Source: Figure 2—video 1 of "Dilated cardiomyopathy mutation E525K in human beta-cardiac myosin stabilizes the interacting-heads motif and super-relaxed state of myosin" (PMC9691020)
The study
The authors make a purified two-headed fragment of human beta-cardiac myosin (heavy meromyosin with 15 heptads of tail, a leucine zipper and a C-terminal GFP tag), expressed in mouse C2C12 muscle cells. They compare normal protein (WT) with the E525K mutant and ask whether the mutation alters motor activity and the auto-inhibited state of myosin.

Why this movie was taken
It is the in vitro motility assay, with no cells present. Myosin is attached directly to a nitrocellulose-coated coverslip; actin filaments (rabbit skeletal actin) labelled with phalloidin-Alexa 555 lie on top, in buffer with ATP at 25 °C. Only the actin is seen, as bright filaments on a dark background. Left panel WT, right panel E525K. One frame per second for 2 min, 60× objective; the printed clock runs from 00:00 to 02:00. No scale bar is visible in the frames supplied.

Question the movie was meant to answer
How do actin filaments behave on a surface of WT myosin compared with E525K myosin, in whether they move and how fast?

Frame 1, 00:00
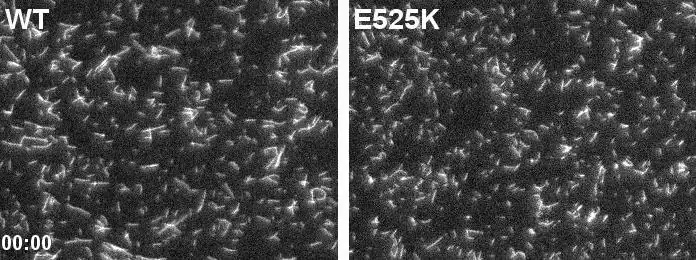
Cardiac myosin heads, bound to the coverslip, are holding actin filaments at the surface, where cycles of ATP hydrolysis can push them along. Each head binds actin, swings its lever arm as phosphate leaves, then releases ADP and detaches when new ATP binds. Because myosin II steps toward the barbed end, an actin filament over fixed heads should glide with its pointed end leading. Sliding speed depends largely on step size and on how long each head stays strongly bound, with some influence from the number of available heads. E525K replaces an acidic residue with a basic one in the motor's actin-binding region, so it could alter these steps. It could also change how many heads fold into the auto-inhibited state, although surface attachment probably disturbs that folding.

Both surfaces have captured many actin filaments, which lie flat and in focus with no common orientation, as expected from randomly placed motors. Most are short; the WT field holds more long or curved filaments, some crossing or clustered, while those on E525K look shorter. That could reflect shearing by motors or simply a different actin preparation, and it says nothing yet about speed. Binding is visible here, but a single frame cannot show whether either myosin is moving actin.

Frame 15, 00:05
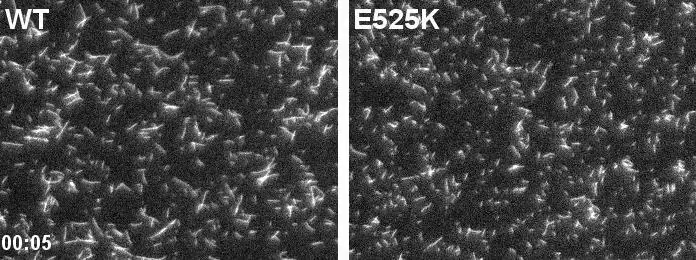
Both myosins are turning ATP hydrolysis into actin sliding, so E525K has not abolished motor activity. Filaments on both surfaces change position from second to second while staying flat and in focus, as expected when some heads hold each filament while others detach and rebind.

On WT, one filament keeps a tight loop for about 3 s, then opens out, while neighbours bend and cross. Probably the free leading tip fluctuates until new heads capture it; the rest of the filament is then drawn along that path, or buckles if a poorly cycling head pins the front. On E525K, a curved filament straightens as it travels steadily in one direction over about 4 s. That continued progress fits polarity-directed gliding better than back-and-forth diffusion.

Movement is not uniform: some filaments on both surfaces shift little, perhaps held by inactive heads. The dense, crossing filaments make many identities uncertain, so neither myosin can yet be called faster by eye.

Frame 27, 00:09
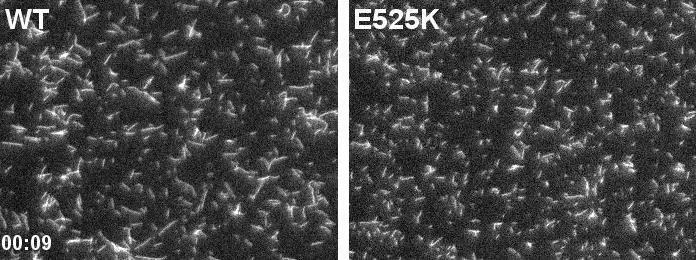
Both myosin surfaces keep sliding actin, and one WT filament now shows how the motors steer it. This short, straight filament advances along its own axis from second to second; around 00:08 its leading end bends aside, and the rest begins to follow. That fits heads binding a fluctuating tip and pulling the body along the path it sets; the leading end is presumably the pointed end. Nearby, a small hooked filament stays curled until about 00:08 and then opens, while the larger WT loop present at 00:05 has unwound by 00:07.

Another WT filament barely shifts throughout, so motor density or ATP supply in that neighbourhood cannot alone explain the difference. It is more likely held by a few heads that bind without cycling normally.

E525K heads do the same kinds of work: one filament that had swung onto a new heading keeps gliding lengthwise, a short one leaves a bright cluster from 00:07 and slides steadily away, and a third curls into a tight ring. The mutant motor therefore both propels and bends actin, at a pace like that of the WT movers here.

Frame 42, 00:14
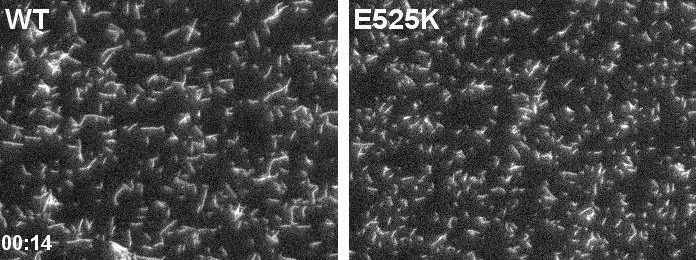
Both surfaces keep bending actin as well as pushing it, and the bends release within seconds. The WT heads steer one filament around a sharp turn: it slides lengthwise, its front swings aside by about 00:12, and by 00:14 its body forms an arc. This fits the tip-capture steering described earlier, since a filament drifting freely would be less likely to lay its body along its own front's path.

A WT loop opens into a longer curve around 00:13, and the tight ring on E525K is gone by about 00:12. Bent actin stores elastic energy, so a loop probably opens once its crossing point or a holding head lets go and active heads pull the filament onward.

A straight WT filament stays almost in place throughout, as does a crossed pair elsewhere, while neighbours move. This strengthens the case for local tethering, probably by non-cycling heads. Short, crowded E525K filaments are harder to follow, but the one that left a cluster at 00:07 can be: it keeps a straight course without reversing, passing more than its own length by 00:14. E525K heads can thus sustain directed transport too.

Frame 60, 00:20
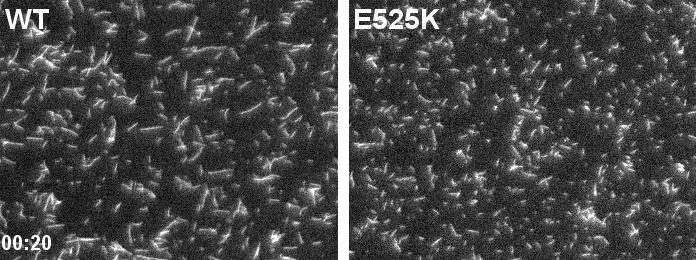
Heads on both surfaces now give clear sustained transport. One long WT filament slides along its own axis for about 6 s, covering roughly its own length without reversing. A second, lying elsewhere, advances at a broadly similar pace, and a curved third straightens as it travels. Sustained lengthwise travel without a long pause suggests that enough heads cycle under each filament for new ones to take hold as others detach. In similar myosin II assays, ADP release and the ATP-driven detachment that follows are usually thought to set this speed, because attached heads resist sliding until they let go, although attachment kinetics can also contribute (PMC8560993).

Between these moving filaments, one WT filament stays nearly in place throughout. A bent neighbour keeps much of its shape while one end shifts, as expected if part of it is tethered. Their stability also rules out whole-field drift as the source of the gliding.

On E525K, one short filament keeps sliding in a single direction for the whole 6 s and covers nearly three of its own lengths, and others glide in different directions. Their pace at least matches that of the WT movers, so the mutation leaves continuous gliding intact.

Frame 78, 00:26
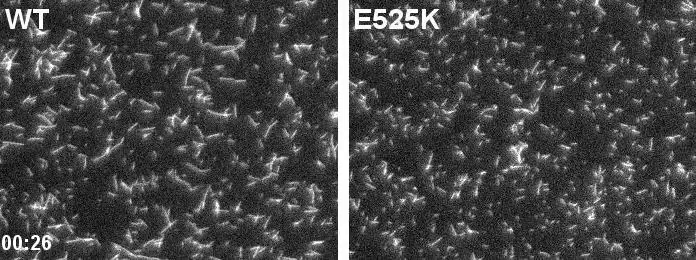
WT heads keep moving actin steadily, and one filament now shows that an obstacle need not stop it. It slides lengthwise for the full 6 s, covering a little more than its own length. From about 00:22 its front meets a short filament that hardly moves, then crosses it without an obvious pause and curves aside beyond it. Heads along its body probably share the load, so local crowding costs it little. The short filament stays put through the crossing, which again suggests tethering, and a hooked neighbour also holds its place. Elsewhere two WT filaments run into each other from about 00:22, and by 00:26 they overlap so closely that they look like one.

Two other WT filaments, one clearly shorter, glide at a broadly similar pace while turning onto steeper paths. That weak dependence on length fits speed that no longer rises much with the number of bound heads, though three filaments are only a hint.

On E525K, persistent clusters remain, but between them a short filament glides more than twice its own length from 00:20 to 00:25 along a curving path, and another swings round as it slides. The mutant heads therefore steer as well as propel.

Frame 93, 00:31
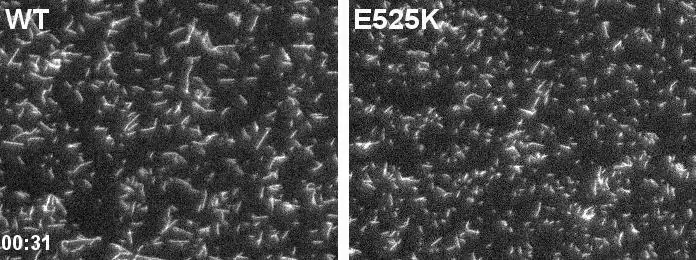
WT heads are moving neighbouring filaments in opposite directions at once, which shows that each filament's own polarity sets its course. What looks like one long filament at 00:26, brighter near its middle, separates by 00:27 into two that glide steadily apart until 00:31. Because they had approached from opposite sides before overlapping, this is two filaments of opposite polarity sliding past each other, not breakage. The opposing paths also rule out fluid flow as the driver.

Another WT filament slides lengthwise beneath a crowded cluster, then bows as its front turns aside after 00:29, in keeping with tip-led steering. A nearby filament, crossed by others, remains almost in place, probably tethered.

On E525K, one long filament draws its whole body through an S-shaped path as it glides about its own length, while a short neighbour slides steadily away along its axis. This is the same tip-led steering that WT shows. The central cluster breaks up by about 00:30 while another grows brighter, so filaments there are not permanently trapped.

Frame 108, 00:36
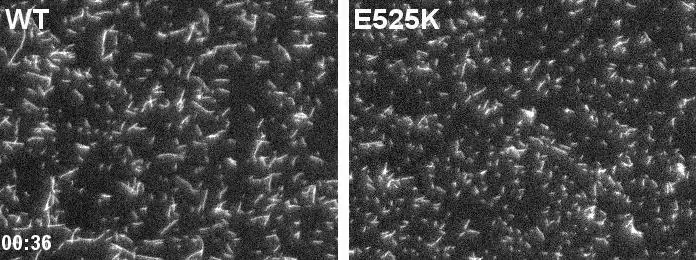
WT heads can lose their grip on productive sliding mid-run, which shows that a moving filament can become a stalled one. One straight filament slides steadily along its axis until about 00:34, covering roughly half its length, then slows and almost stops through 00:36. Nearby, a filament leaves a parallel group and keeps gliding lengthwise over about its own length, so ATP depletion is an unlikely cause. Probably the first filament reached a few heads that bind but release poorly. It does not buckle, so the drag may lie toward its rear, or the filament may be too short and stiff to bend.

At another WT site, a thin filament emerges from the tip of a V-shaped cluster from about 00:33 and extends away while the V narrows. This suggests that heads can draw one filament out of a crowded group.

On E525K, one cluster breaks up by about 00:35, while a compact bright one forms beside it and another persists. Away from them a short filament glides about two of its own lengths in 5 s without pausing, so the mutant heads keep transporting free filaments while others crowd.

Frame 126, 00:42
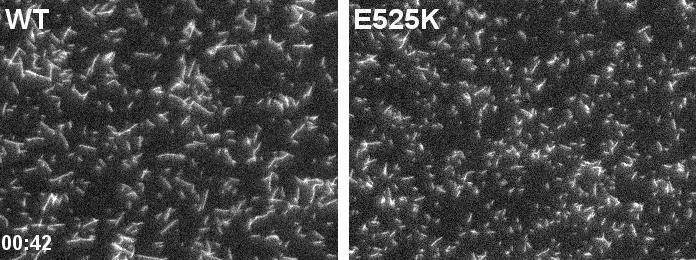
WT heads keep pulling individual filaments out of crowded bundles. By 00:38 a long filament projects from one bundle; it glides lengthwise away from it and past a shorter filament lying across its path, and its rear is clear of that filament by about 00:41. The shorter filament creeps only a little, and the rest of the bundle stays behind. Selective extraction argues against strong crosslinking in the bundle. More probably its filaments simply overlap, and heads drive each according to its polarity and its own tethers.

Elsewhere, a gently curved WT filament barely shifts for 6 s. Another drifts slowly along its axis as a knot of short filaments gathers at its tip by 00:40, then loosens by 00:42. Probably some heads there slow sliding without stopping it.

On E525K, several of the compact clusters present at 00:36 fade by about 00:40, so those were transient meeting points, whereas actin stays dense at two other spots, near one side and toward the lower edge. Meanwhile a short filament glides between crowds from 00:37 to 00:42, covering well over its own length along a curving course at a pace like that of the WT movers.

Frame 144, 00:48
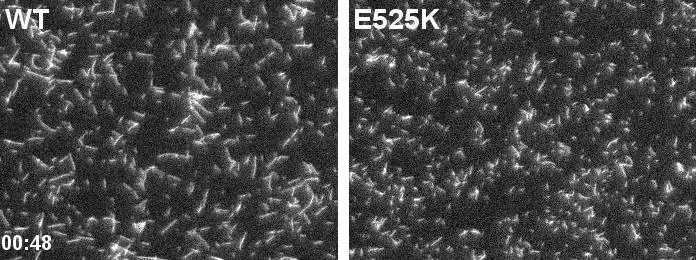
WT heads are carrying one filament away from a slower partner along a curved path. A bent filament seems to lengthen between 00:43 and 00:44, then by about 00:45 a faint leading part separates, turns, and reaches a neighbouring cluster by 00:47. The part left behind keeps nearly its original place, shape and length. This favours two overlapping filaments, one gliding and one tethered, although breakage cannot be excluded.

That neighbouring cluster contracts by 00:45, then opens into a smooth arc that lasts through 00:48. Heads probably pull its filaments along different paths, and the arc may be one filament bent by its steered tip or by a tether. Another WT cluster draws together and brightens, so crowds form as well as disperse. The gently curved filament noted at 00:42 still barely moves.

E525K heads carry one short filament more than three of its own lengths in 6 s, in one direction and past a dense cluster, at about the pace of the WT movers. New loose groups form as others fade. The mutant motor therefore sustains gliding where a filament is free to move.

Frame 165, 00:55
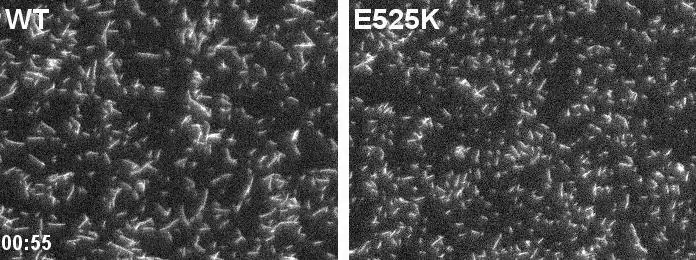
A WT filament that had been held for many seconds is released and starts to glide, the reverse of the stall at 00:34-00:36. The gently curved filament stays put until about 00:48; then its front swings aside, and the body slides along that path into a neighbouring crowd, which brightens around 00:51. Holding is therefore reversible, as expected if one or a few slow heads finally let go. A small ring forms beside the crowd around 00:52 and has opened by 00:53.

Elsewhere WT heads drive two filaments into each other. One slides lengthwise toward another, and they meet end to end around 00:52. What then looks like one long filament shortens through 00:55 as its rear end keeps advancing. That favours overlap over end-to-end joining, so apparent length cannot always be read as the length of one filament. WT filaments also gather into a bar that grows shorter and brighter from 00:51, probably again by overlap.

On E525K, a short filament glides over four of its own lengths by 00:54, about as fast as any WT mover here. Short filaments regroup into a loose fan by 00:55, yet one bright knot stays put, so actin is held at some places on this surface while gliding freely at others.

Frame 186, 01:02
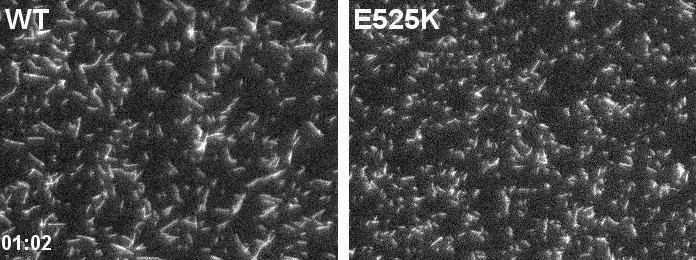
WT heads are now adding a filament to a crowd, the reverse of the extraction seen at 00:38-00:41. A short filament glides lengthwise in one direction from 00:55, reaches a box of crossed filaments by about 01:00, and merges into a brighter clump by 01:02 as the box loses its outline. Probably it overlaps filaments already held there, while heads or contact between filaments rearrange the group.

Below this cluster, two filaments that met in a V separate. One slides steadily away over roughly its own length, while its partner straightens but hardly leaves its place. Another short filament keeps both its position and its angle throughout. A single flexible attachment would let it pivot, so probably at least two poorly cycling heads hold it.

On E525K, a short filament glides more than three of its own lengths between 00:56 and 01:01 without reversing, at a pace matching the WT movers. The loose fan spreads and one bright cluster fades by about 00:57, but the knot noted at 00:55 remains. Mobile and held actin thus coexist on both surfaces.

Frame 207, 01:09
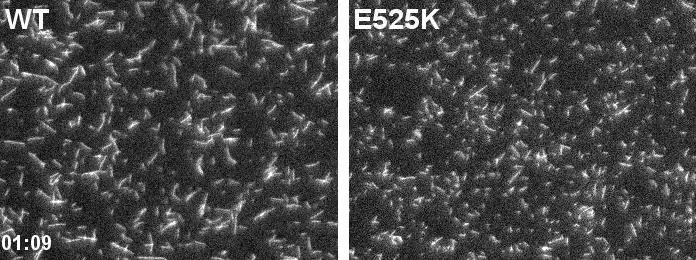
WT heads drive filaments at right angles to each other at a broadly similar pace, so one randomly attached motor population can serve any filament direction. One filament, arched at first, straightens by about 01:06 and covers roughly its own length by 01:09. Nearby, another slides along its axis by a similar distance, nearly perpendicular to it, and its front bends aside at the end. Probably the heads swivel on flexible links to match each filament's polarity. A third parts from the arched filament around 01:04 and moves away more slowly, suggesting added drag or fewer productive heads. Several neighbours stay fixed in place and angle throughout.

The WT clump formed at 01:02 opens into a Y and then separate filaments by 01:09, so joining a crowd did not lock that actin there.

On E525K, one short filament runs dead straight over three of its own lengths by 01:08, and two others glide in other directions, so its heads too serve any filament direction, at a pace like WT's. The bright knot near one edge loosens by 01:09, but the spot stays richer in actin than nearly all of the field. Filaments there may come and go while something in that patch, probably denser or poorly cycling heads, keeps capturing them.

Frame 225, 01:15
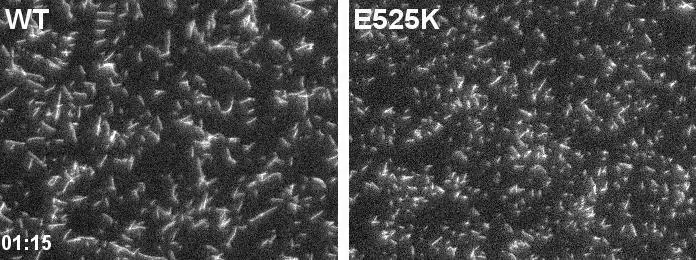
WT heads pull a long filament around a sharp corner, the clearest case yet of its body retracing the path set by its front. The front turns aside around 01:10, the rest slides through the same bend, and by 01:13 the whole filament lies straight along its new heading. It then only creeps until 01:15, although neighbours keep gliding. Probably it met poorly cycling heads after the turn, while strain from bending is a less likely brake because the filament had already straightened.

Nearby, a second WT filament glides steadily into a crowd, which condenses into a short bright bar, probably by overlap. Elsewhere, a compact closed loop keeps its place throughout, unlike the loops that opened earlier, even as the bar-like bundle beside it breaks up by 01:15. The loop is probably held at several points, though circling in place cannot be excluded.

On E525K, actin gathers into a loose central group from about 01:11, while another cluster persists until 01:14 and then loosens. Crowding is heaviest there now, and no filament can be followed gliding right through the interval.

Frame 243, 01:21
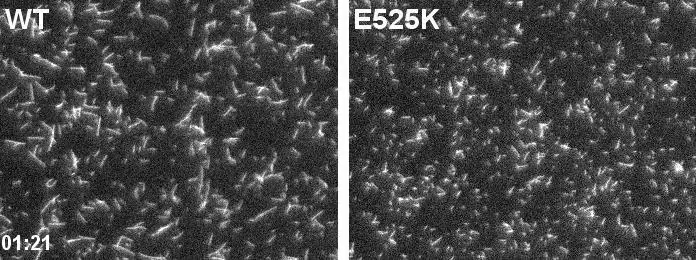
The WT filament that turned the corner and then crept has started again: from about 01:16 its heads carry it a little more than its own length along its axis without reversing. Its pause was therefore temporary, as expected if a few slow heads let go. A nearly parallel filament of similar length nearby keeps its place for all 6 s. Shared direction and similar length make whole-field drift or a simple length effect poor explanations, so the still filament is more likely held by poorly cycling heads.

The compact WT loop is partly taken apart. At 01:16 one end opens into an arm that peels away, and by 01:18 a smaller oval is left in the same place. The loop was therefore not one sealed ring: either a second filament lay along it, or one filament slid partly free, while the remaining actin stays held to the surface. The crowd just above condenses into a narrow bar, probably through overlap.

On E525K, the central group persists but loosens, and a compact bright cluster appears by 01:20 near one edge, where an earlier knot had sat. A short filament turns as it glides into another crowd, covering more than its own length by 01:21. Free actin is still transported there while some places keep collecting it.

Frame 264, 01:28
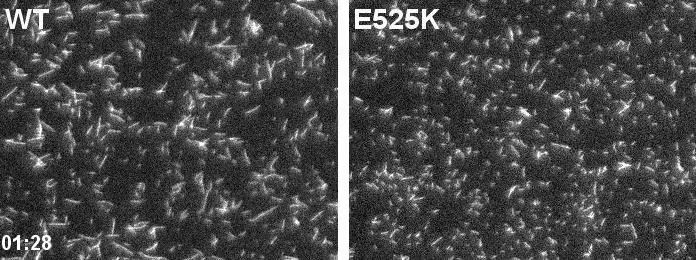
WT heads pull actin through smooth curves as well as sharp corners, and two filaments show it together. One starts arched, slides along its arc through roughly a quarter turn, and by 01:27 lies nearly straight on its new heading. A longer one also draws its rear through the bend its front had taken, until only a short length remains near the dense actin it is passing. Since each rear follows its front, heads along the body probably hold it close to one track. A third WT filament glides lengthwise into another, crosses it by 01:27, and the pair tightens into a compact cross, showing that passage through an obstacle is not always free.

The small oval left of the WT loop keeps its place even as filaments nearby leave, although one end gaps from second to second; several straight filaments also stay fixed. Surface attachment explains both.

E525K heads show free and blocked gliding side by side. A short filament slides more than three of its own lengths, curving slightly, at the WT pace, while a longer neighbour glides into a stationary filament around 01:26 and the two draw into a bright tangle by 01:28. Crowds on this surface can thus form when moving actin meets held actin. The edge cluster loosens after 01:25.

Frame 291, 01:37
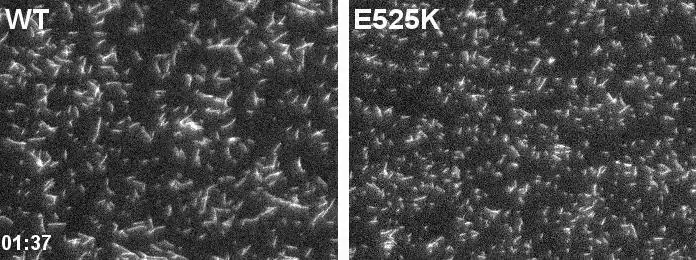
WT heads take one crowd apart while condensing another, so a crowd's fate seems to depend on the filaments in it rather than on any general change in the motors. A bright clump with an arched edge loses its core by 01:31 and becomes an open, box-like outline. After 01:34 this parts into two shallow arcs. Probably heads drew its overlapping filaments along different paths, while slower or tethered ones kept the outline. Meanwhile a neighbouring group contracts, mostly after 01:34, into a compact bright mass, as expected if gliding filaments run in and overlap.

The small WT loop opens at last: by about 01:32 it is two arms joined at one end, and by 01:37 two short, nearly parallel strands in the same place. That makes several tethered strands lying together more likely than one filament circling unseen. A short straight filament elsewhere keeps its place and angle for all 9 s, strengthening the case for tethering at more than one point.

On E525K, a short filament follows a gentle arc for more than three of its own lengths by 01:34, at least as fast as the WT movers. Short filaments gather into a small, roughly parallel group by 01:37, and another bright cluster forms near one edge. Both motors remain active late in the recording.

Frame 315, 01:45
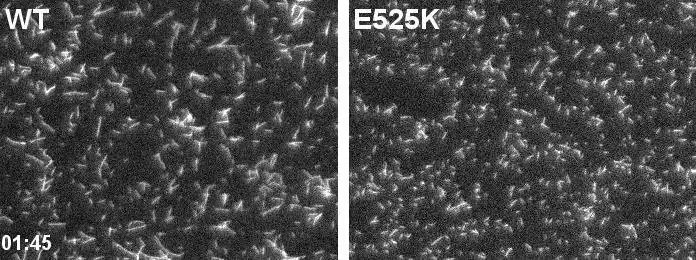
WT heads can crowd actin onto a spot and clear it again within about 4 s. A long bent shape shortens toward one end, as if its rear slides into filaments held there. It becomes a bright knot by 01:39, which has largely dispersed by 01:41. Shortening with brightening favours overlap or folding over loss of actin. A filament just below it barely moves for all 8 s, so the knot's rise and fall is not whole-field drift.

Nearby, a WT Y-shaped group likewise collapses by 01:39, then splits. One short bar slides slowly away along its axis, covering about its own length by 01:45, while its neighbour lags. Another short filament holds its place yet brightens around 01:41 and dims again. Probably a mobile filament passes over a tethered one.

On E525K, at least two short filaments glide continuously for 7 s or more, each covering over three of its own lengths, one of them along an arc. Their pace matches or slightly exceeds that of the WT movers. The parallel group and the edge cluster noted at 01:37 disperse, while a closely spaced parallel pair stays nearly in place from 01:39 to 01:43, so held actin persists beside freely moving actin.

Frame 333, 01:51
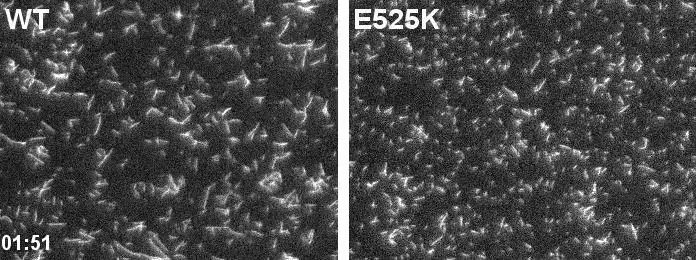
WT heads are packing one crowd tighter while still pulling filaments from its edge. A loose, box-like group draws in mostly after 01:47 and is a compact, ring-like mass by 01:51, probably because overlapping filaments slide past one another while some are held. One filament beside it bends its front aside at about 01:49 and clears the mass by 01:51, in keeping with tip-led steering.

Nearby, what looks like one long filament extends at its lower end by 01:47, then loses that part by 01:51, while the upper part keeps its place. This favours a gliding filament leaving a tethered partner, although breakage is possible. A short WT filament creeps along its axis, covering about its own length in 6 s, past a crossing neighbour that stays put. Probably drag slows it without stopping it.

On E525K, a filament leaves one side of a crowd and glides more than twice its own length along a path that bends first one way and then back, so the mutant heads still steer and carry actin at a pace like WT's. Short filaments gather into a brighter group from about 01:48, while another cluster persists.

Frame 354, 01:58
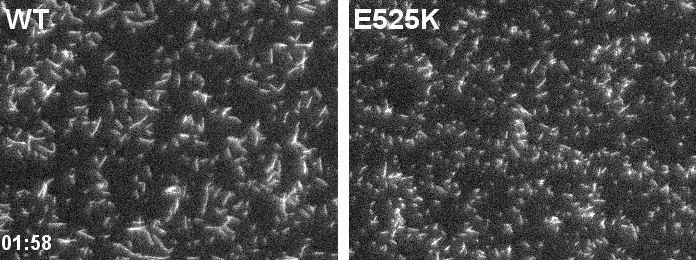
WT heads sort the compact ring-like mass back into open actin, again showing that crowding there is reversible. The ring loses its outline by about 01:53, throws an arm to one side, and by 01:58 its remainder forms a tall, narrow shape. This shape reaches a short filament that has hardly moved, so its apparent growth is probably contact, not one longer filament. That short filament had looked like half of a bent one until its partner glided away lengthwise, favouring overlap. A neighbouring crowd stays loose until 01:55, then tightens into a bright Y. A long filament also slides into a short one by 01:53, and the pair contracts by 01:55. A hooked filament keeps its place and shape throughout, probably tethered at several points.

E525K heads swing one filament onto a new heading as it glides about its own length after 01:53, while the central actin draws into a narrower column. A cluster near the lower edge persists and changes shape, at a spot that has stayed crowded since early in the recording. Gliding on both surfaces near the end argues against complete ATP exhaustion.

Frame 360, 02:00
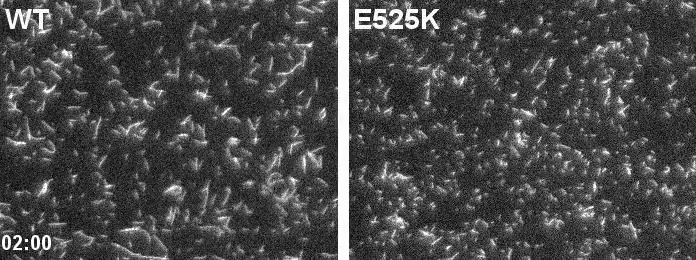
WT and E525K heads are still moving actin when the recording ends, so neither surface has run down within 2 min. On WT, a bright Y-shaped group opens by 02:00 into a V with a separate short piece below. A nearby tall, bright junction parts into two smaller bent shapes. Both changes fit heads drawing overlapping filaments along different paths. Just below, actin spreads into an open ring-like outline, probably several filaments rather than one loop. A short bright filament beside these groups and a longer one farther away hold their places and angles, so local tethering persists alongside motion.

On E525K, a short line of actin appears by 01:59 and remains at 02:00, another filament bends as it slides, and the cluster near the lower edge becomes compact and then loosens. The central actin stays crowded.

Taken with the earlier runs, free filaments on E525K have glided at WT's pace or slightly faster: following isolated filaments over the whole recording puts the mutant's typical speed about 10-15% higher, a difference within the uncertainty. E525K therefore does not slow sliding here. How many heads are auto-inhibited needs a different assay, because sliding speed changes little with head number once enough heads can bind.

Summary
Cardiac myosin heads fixed to the coverslip bind actin, swing their lever arms as phosphate leaves, release ADP and detach when ATP rebinds, so many unsynchronised heads slide each filament. Both surfaces held actin at 00:00 and moved it by 00:05. Both then carried filaments lengthwise for many seconds: WT at 00:14–00:26 and often later, E525K in one unbroken run from 00:07 to 00:20 over nearly five filament lengths. WT heads drove neighbours in opposite directions (00:26–00:31) and drew one body around the corner its front had taken (01:09–01:13); E525K drew a filament through an S-shaped path (00:26–00:31). Each filament's polarity and captured tip thus seem to set its course. Other filaments stayed put beside moving ones, probably held by poorly cycling heads. Holding was reversible: one WT filament stalled at 00:34, another was released at about 00:48, and a third crept and then restarted at 01:16. Crowds formed and dispersed repeatedly, probably as filaments overlapped or ran into held ones. Gliding continued on both surfaces to 02:00, which argues against complete ATP exhaustion.

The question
Both WT and E525K myosin move actin, and the mutant is not slower. Filaments fall into two groups on each surface, nearly still or clearly gliding. Following isolated gliders over the whole recording gives E525K a typical speed about 1.1 times that of WT, with an uncertainty of roughly 0.9 to 1.3, and the rate at which the whole actin pattern changes leads to the same answer. So the speeds are equal within error, or E525K is slightly faster. Speed stays steady through the 2 min on WT and shows no fall on E525K. Far fewer E525K gliders can be followed, mainly because its filaments are shorter and crowded. This is one field per protein, and without a scale bar I can give no absolute speed. In later work with single-headed fragments, E525K slid actin faster than WT at 50 mM KCl (PMC13264367). The movie does not measure auto-inhibition: other studies find that E525K stabilises the folded state (PMC13287786), but sliding speed saturates with head number (PMC8560993), so normal gliding cannot exclude it.

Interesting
1. E525K actin is shorter than WT actin from 00:00 to 02:00, by 10–20% for isolated filaments, and the gap hardly changes. Gliding motors can fragment actin (PMC7948409), but a steady gap means that any extra shearing happened before recording; a different actin preparation would do as well. Swapping one actin batch between surfaces and measuring lengths with and without ATP would test this.

2. Mobile and held actin coexist on both surfaces, and the held share looks somewhat larger on E525K: very roughly half of the signal, against somewhat over two fifths on WT. Two E525K spots stay crowded for most of the recording. Poorly cycling heads or uneven motor density could cause this, and with one field each the difference is tentative. Removing ATP-insensitive heads by pelleting them with actin in ATP (PMC6494787), then comparing held fractions over several fields, would test it.

3. A compact WT loop sat in one place from about 01:09, lost an arm at 01:16, and opened by 01:32 into two short strands that stayed there. Tethered strands lying together now seem more likely than one filament circling unseen. Sparsely speckled actin would settle it.

